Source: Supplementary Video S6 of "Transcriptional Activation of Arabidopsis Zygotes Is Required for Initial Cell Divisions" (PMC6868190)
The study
The authors culture isolated, self-pollinated Arabidopsis thaliana (Col-0) seeds in the presence or absence of inhibitors and follow zygotes and early embryos inside them by live imaging, to test the role of active transcription at this stage.

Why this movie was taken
It is the 500 µM triptolide (TPL) condition, in N5T culture medium (Nitsch medium with 5% trehalose) with 0.5% DMSO. Triptolide is a transcriptional inhibitor that induces degradation of RNA polymerase II components. Seeds carry two reporters driven by the WOX2 promoter, described as embryo-specific: H2B-GFP (green, nuclei) and tdTomato-RCI2b (red, plasma membrane). Single panel, spinning-disc confocal; each frame is a maximum projection of 10 planes 1 µm apart, with contrast and brightness adjusted afterwards for each channel. The printed clock is hours:minutes after incubation, 01:00 to 27:00; 27 frames, so about 1 h apart. Scale bar 50 µm.

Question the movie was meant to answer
What happens to the labelled zygote or embryo during culture with this drug, and does it divide, and if so when?

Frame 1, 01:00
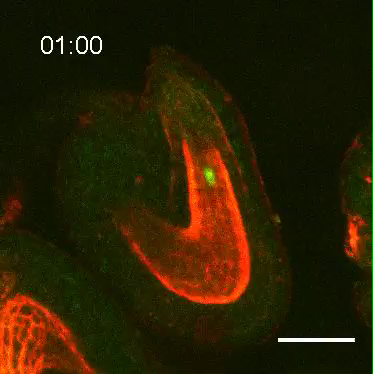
The subject is a young Arabidopsis seed: integuments surround the curved embryo sac, and the zygote sits at its micropylar end, the tapered end of the seed, next to the developing endosperm. Normally, after fertilization, the zygote elongates along the micropylar-chalazal axis, moves its nucleus toward the future apical end, and divides asymmetrically. The small apical daughter founds most of the embryo, while the larger basal daughter mainly forms the suspensor. Triptolide tests whether this requires new transcripts or can run on RNA and protein already present. The reporters also need transcription, so their loss alone would not prove cell death.

At one hour, the embryo lineage appears to be a single undivided cell: one compact, slightly elongated H2B-GFP nucleus lies inside the micropylar arm of the sac, with no second labelled nucleus and no condensed mitotic figure. This fits a zygote in interphase, although its full outline, and so its stage of elongation, cannot be resolved. The tdTomato-channel signal follows the whole sac, so it is not confined to the zygote; it may include endosperm membrane, carry-over from the central cell, or seed-coat autofluorescence. The nuclear signal shows H2B-GFP was made, probably mostly before the drug could act, so it says little yet about transcription now.

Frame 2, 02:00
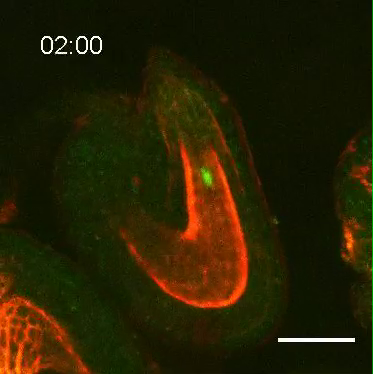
The zygote stays in interphase through the second hour. It still holds one compact H2B-GFP nucleus, elongated along the micropylar-chalazal axis, with no second nucleus or mitotic figure. The nucleus also keeps its place in the micropylar arm, since its small displacement matches that of the surrounding seed, so there is no sign of nuclear migration.

This does not yet show a drug-induced arrest. An untreated zygote could also spend this hour without dividing, and triptolide must first enter through the integuments before RNA polymerase II is lost. The nucleus remains about as bright as before, which probably reflects the stability of H2B-GFP already in chromatin and cannot show whether WOX2 transcription continues.

The sac keeps its curved outline, with no sign of collapse. Its main change is a loss of tdTomato-channel signal: the lumen dims by about a fifth and the lining looks thinner. If this is membrane reporter inherited from the central cell, turnover could contribute, but the right-hand neighbouring seed dims by about a quarter, so bleaching or a focus shift would explain it as well.

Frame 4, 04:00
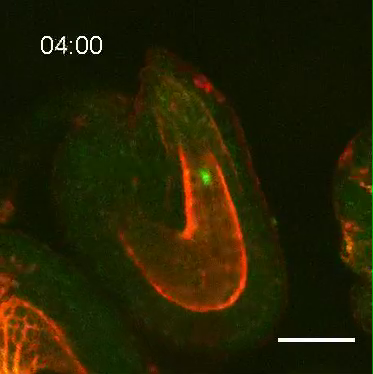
The zygote remains undivided at four hours: it still has one H2B-GFP nucleus in the micropylar arm, with no paired daughter nuclei and no metaphase-like bar. Hourly sampling could miss mitosis itself, but not its lasting product, two nuclei, so no division has been completed.

The labelled chromatin area has become shorter and patchier than at two hours, from about 10.5 to 9 µm long. This could be early chromatin compaction or slow loss of H2B-GFP that is no longer being replaced, but bleaching or a small focus change would look the same, so I would not call it a drug response yet. The tdTomato-channel signal in the sac lumen has weakened further, and the neighbouring seed dims too.

Cells at the seed surface beside the micropyle begin to glow in the tdTomato channel at 03:00 and more strongly by 04:00. An embryo-specific WOX2 reporter is not expected in this maternal tissue, so autofluorescence, perhaps from handling stress, is more likely. The sac keeps its curved shape, with no collapse. Four hours is still too early to distinguish arrest from normal interphase.

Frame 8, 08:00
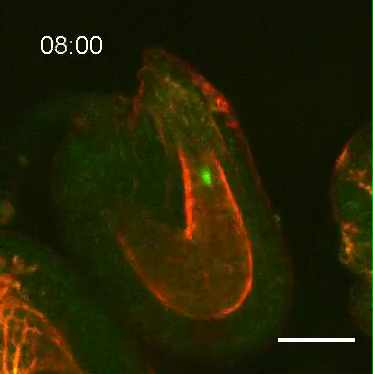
The zygote completes no division by eight hours: it still has one H2B-GFP nucleus at nearly the same place in the micropylar arm, with no daughter nucleus or mitotic figure. The shorter, patchier chromatin noted at four hours did not progress. The nucleus is again slightly elongated and at least as bright, which argues against steady compaction or rapid H2B-GFP loss and favours a focus or sampling effect. Stable H2B-GFP could persist even if RNA polymerase II is already being lost, so this does not show that transcription continues.

The embryo sac appears to enlarge slightly, its curved end moving outward by about 5 µm, most clearly in the last hour, while the nucleus and micropylar tip barely move. The seed's outer edge shifts outward too. Endosperm turgor stretching the integuments could do this using existing proteins, but the thinner tdTomato-channel boundary and altered neighbouring seed suggest a focus change contributes. Arrest versus a long interphase remains unresolved.

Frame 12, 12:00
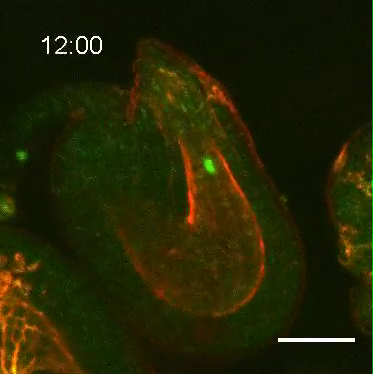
The seed is still growing while its zygote stays undivided. The embryo sac widens hour by hour, its outer curve moving outward by about 8 µm while the inner bend and the micropylar tip shift the opposite way and neighbouring seeds barely move. Drift or focus change alone cannot produce that, so the enlargement I called uncertain at eight hours is probably real. Endosperm turgor and wall loosening could drive it with existing proteins, and this argues that the seed is alive and osmotically intact. The thinner, dimmer tdTomato-channel boundary fits stretching, with lost resupply also possible.

The zygote nucleus rides along with the micropylar arm rather than migrating within it. It remains single and elongated, without a mitotic figure, and its H2B-GFP looks fuller and brighter. That could be continued translation or maturation of reporter, incomplete transcriptional block, or better focus. Chromatin loss is not evident. Lack of division now looks less like general seed failure, but delay and arrest remain inseparable.

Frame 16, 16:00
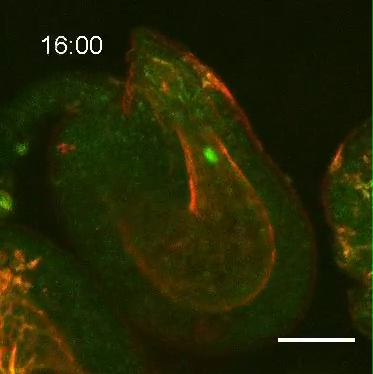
The seed keeps expanding while its zygote stays in one undivided state, so growth of the maternal and endosperm compartment is now clearly uncoupled from the embryo's cell cycle. The outer curve of the sac moves a further 6 µm or so from the inner bend, gradually over the four hours, on top of a general shift of the seed toward its micropylar end. Turgor acting on walls that can still yield probably suffices for this.

The zygote's single H2B-GFP nucleus is mostly carried along with the arm, but it ends 1-2 µm closer to the inner bend and about 2 µm farther from the micropylar tip. Uneven stretching of the arm could do that, as could a slow drift of the nucleus toward the chalaza. The nucleus also tilts by 10-15 degrees, with no mitotic figure or fragmentation, which favours a stalled interphase over chromatin breakdown. Fifteen hours of observation make a simple delay less likely, though only an untreated control can settle that.

The tdTomato-channel boundary keeps fading, and the lower neighbouring seed dims too, so bleaching, focus or unreplaced reporter all remain possible. At 16:00 a small cluster of bright bodies appears abruptly in the seed coat on the side away from the zygote, probably autofluorescent or stressed cells.

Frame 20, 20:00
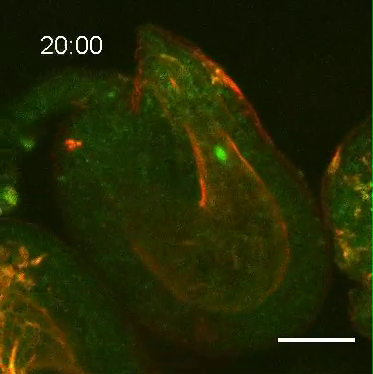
The zygote remains undivided at twenty hours while the seed around it is still growing, though more slowly, which strengthens the case for an arrested cell in a living seed. Its single H2B-GFP nucleus shows no daughter, mitotic figure or fragmentation, and its slight fluctuations in size and brightness stay within hourly flicker. The persistence probably reflects stable histone in intact chromatin more than new transcription.

Most of the seed's movement is now a sideways shift: the tip, nucleus and inner bend all move 6-7 µm toward the neighbouring seed, which stays nearly still and is almost touched. The sac itself widens by only about 3 µm from the inner bend to the outer curve, roughly half the gain of the previous four hours. The nucleus again ends 1-2 µm closer to the bend and about as much farther from the micropylar tip. Because the span from tip to bend has hardly changed, recession of the bend alone does not explain this; uneven tissue stretch and a slow chalazal drift of the nucleus both remain possible.

The tdTomato-channel boundary fades further. The right-hand neighbour holds steady, but its signal appears in both channels and is probably autofluorescence, so it cannot rule out bleaching of the reporter.

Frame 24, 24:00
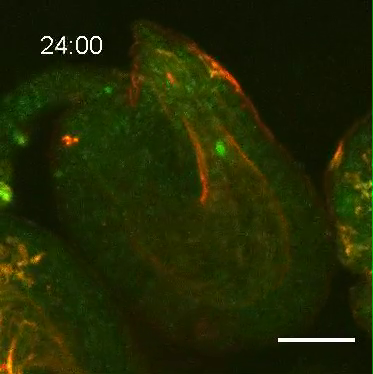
The zygote still has not divided at twenty-four hours, so it has shown no division for nearly a day in culture, and its nucleus now changes for the first time beyond hourly flicker. The single H2B-GFP nucleus stays in the micropylar arm, its spacing from the inner bend changing by less than 1 µm, with no daughter nucleus or mitotic figure. Its total signal falls by about a quarter, in steps at 22:00, 23:00 and 24:00, below every earlier value, and its labelled area drops by about a tenth. The surrounding seed tissue does not dim in the same channel, so this is not a general loss of exposure. Slow loss of histone reporter that is no longer replaced, declining health of the cell, or the nucleus leaving the imaged depth could each produce it.

Sac expansion has almost stopped: the distance from inner bend to outer curve grows by only about 1 µm. Growth on stored proteins may be running down, or contact with the neighbour may be resisting it; that neighbour has shifted slightly away, as if pushed.

The tdTomato-channel boundary nearly vanishes around the outer curve but persists along the micropylar arm. Since the lower neighbour also dims, this cannot be read as transcriptional loss alone.

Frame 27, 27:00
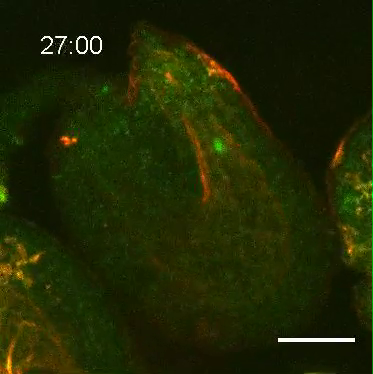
The zygote ends the recording still undivided: after 26 hours of observation it holds one H2B-GFP nucleus in the micropylar arm, with no daughter nucleus, mitotic figure or fragmentation. The labelled nucleus does get smaller and rounder, from about 9 to 7 µm long with roughly a fifth less area, while its total signal stays at the lowered level of 24:00. Chromatin compaction in a failing or quiescent cell could do this, but so could the nucleus lying partly outside the imaged depth. Its distance from the inner bend changes by less than 1 µm, so it is not migrating now.

Sac expansion has stopped, with no collapse. Stored growth proteins may be exhausted, though crowding or culture limits could also end it.

The tdTomato-channel boundary now fades beside the nucleus too, leaving the inner bend brightest, and no outline of the zygote itself has appeared. The adjoining tissue, probably the funiculus, dims as well, so focus drift is a likely contributor.

A block before mitosis, from missing new transcripts, fits best. In the companion DMSO film the zygote divides between 05:00 and 06:00 and its reporters then brighten, so the culture itself permits division, but one treated seed of unknown zygote age cannot exclude drug toxicity.

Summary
After fertilization, the Arabidopsis zygote normally elongates and divides asymmetrically while the endosperm and integuments enlarge around it. In this triptolide-treated seed, those programmes separated. From 01:00 to 27:00 the embryo lineage kept one H2B-GFP nucleus in the micropylar arm, with no mitotic figure, fragmentation or daughter nucleus. The nucleus mostly moved with its surroundings, but between 08:00 and 20:00 its distance from the inner bend fell from about 41 to 36 µm as it grew farther from the micropylar tip. Uneven tissue stretch or a slow chalazal drift could explain that. The zygote's membrane was never outlined, so its elongation is unknown.

The embryo sac enlarged from the first hours, fastest between 08:00 and 14:00, and stopped after about 21:00: the distance from inner bend to outer curve rose from about 44 to 70 µm. Endosperm turgor, a known driver of seed growth (PMC9814827), probably did this through existing proteins, so the seed was evidently alive for much of the recording. Nuclear H2B-GFP rose by up to a fifth by 12:00-19:00, then fell by about a third from 19:00 to 24:00, and the nucleus looked smaller and rounder by 25:00. Unreplaced reporter, a failing cell or focus drift are possible. The sac-lining tdTomato-channel signal faded throughout, but it fades in the DMSO control too, so it does not report the drug.

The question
The labelled zygote persists as one nucleus and does not visibly divide, so there is no division time to report. All 27 frames show a single labelled nucleus, and hourly sampling would not miss two lasting daughters unless they overlapped in the projection or one lost its label. The companion films show what division looks like: in DMSO (Video S5) one nucleus becomes two between 05:00 and 06:00, both daughters then brighten strongly, and tdTomato outlines the growing embryo. A zygote delayed by another inhibitor (Video S10) divides between 10:00 and 11:00. None of this happens here. Other work also finds that RNA polymerase II inhibition delays or arrests Arabidopsis zygote division (PMC7317025). Arrest before mitosis for want of new transcripts therefore fits best, and seed expansion argues against early general death. The cause is still not proven by one seed: matched zygote ages, more seeds and measured RNA polymerase II loss are needed to exclude slow cycling or toxicity.

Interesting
1. The sac grows without the embryo dividing. It widens beside the inner bend from roughly 31 to 47 µm by about 15:00, while the integument beside it stays about 27 µm thick. The DMSO seed enlarges by a similar proportion but is still expanding at 20:00, when this one has nearly stopped. Early seed growth may run on stored products, or the drug may enter incompletely. I am confident of the growth, not the cause. Endosperm nuclear reporters, turgor measurements and nascent-RNA labelling by tissue would test it.

2. Neither WOX2 reporter shows the sustained rise in the embryo lineage seen in the control. The DMSO daughters' H2B-GFP brightens several-fold within about four hours of division and their membranes become labelled, whereas here the single nucleus ends dimmer and no cell outline appears. Blocked WOX2 transcription would do this, but so might arrest before the stage when the reporter normally rises. Confidence is moderate because brightness was adjusted separately for each film. Nascent WOX2 RNA and zygotes arrested by a non-transcriptional drug would separate them.

3. Clumped signal appears on the seed surface: beside the micropyle from 03:00, at the lower neighbour's edge by 08:00-09:00, and abruptly as a small cluster on the seed coat away from the zygote at 16:00. Similar clumps form in the Video S10 seed, whose zygote does divide, so they do not predict arrest. Stress, cell death or autofluorescent phenolics are possible. I am sure of the change and unsure of its identity. Spectral imaging and a viability dye would distinguish them.

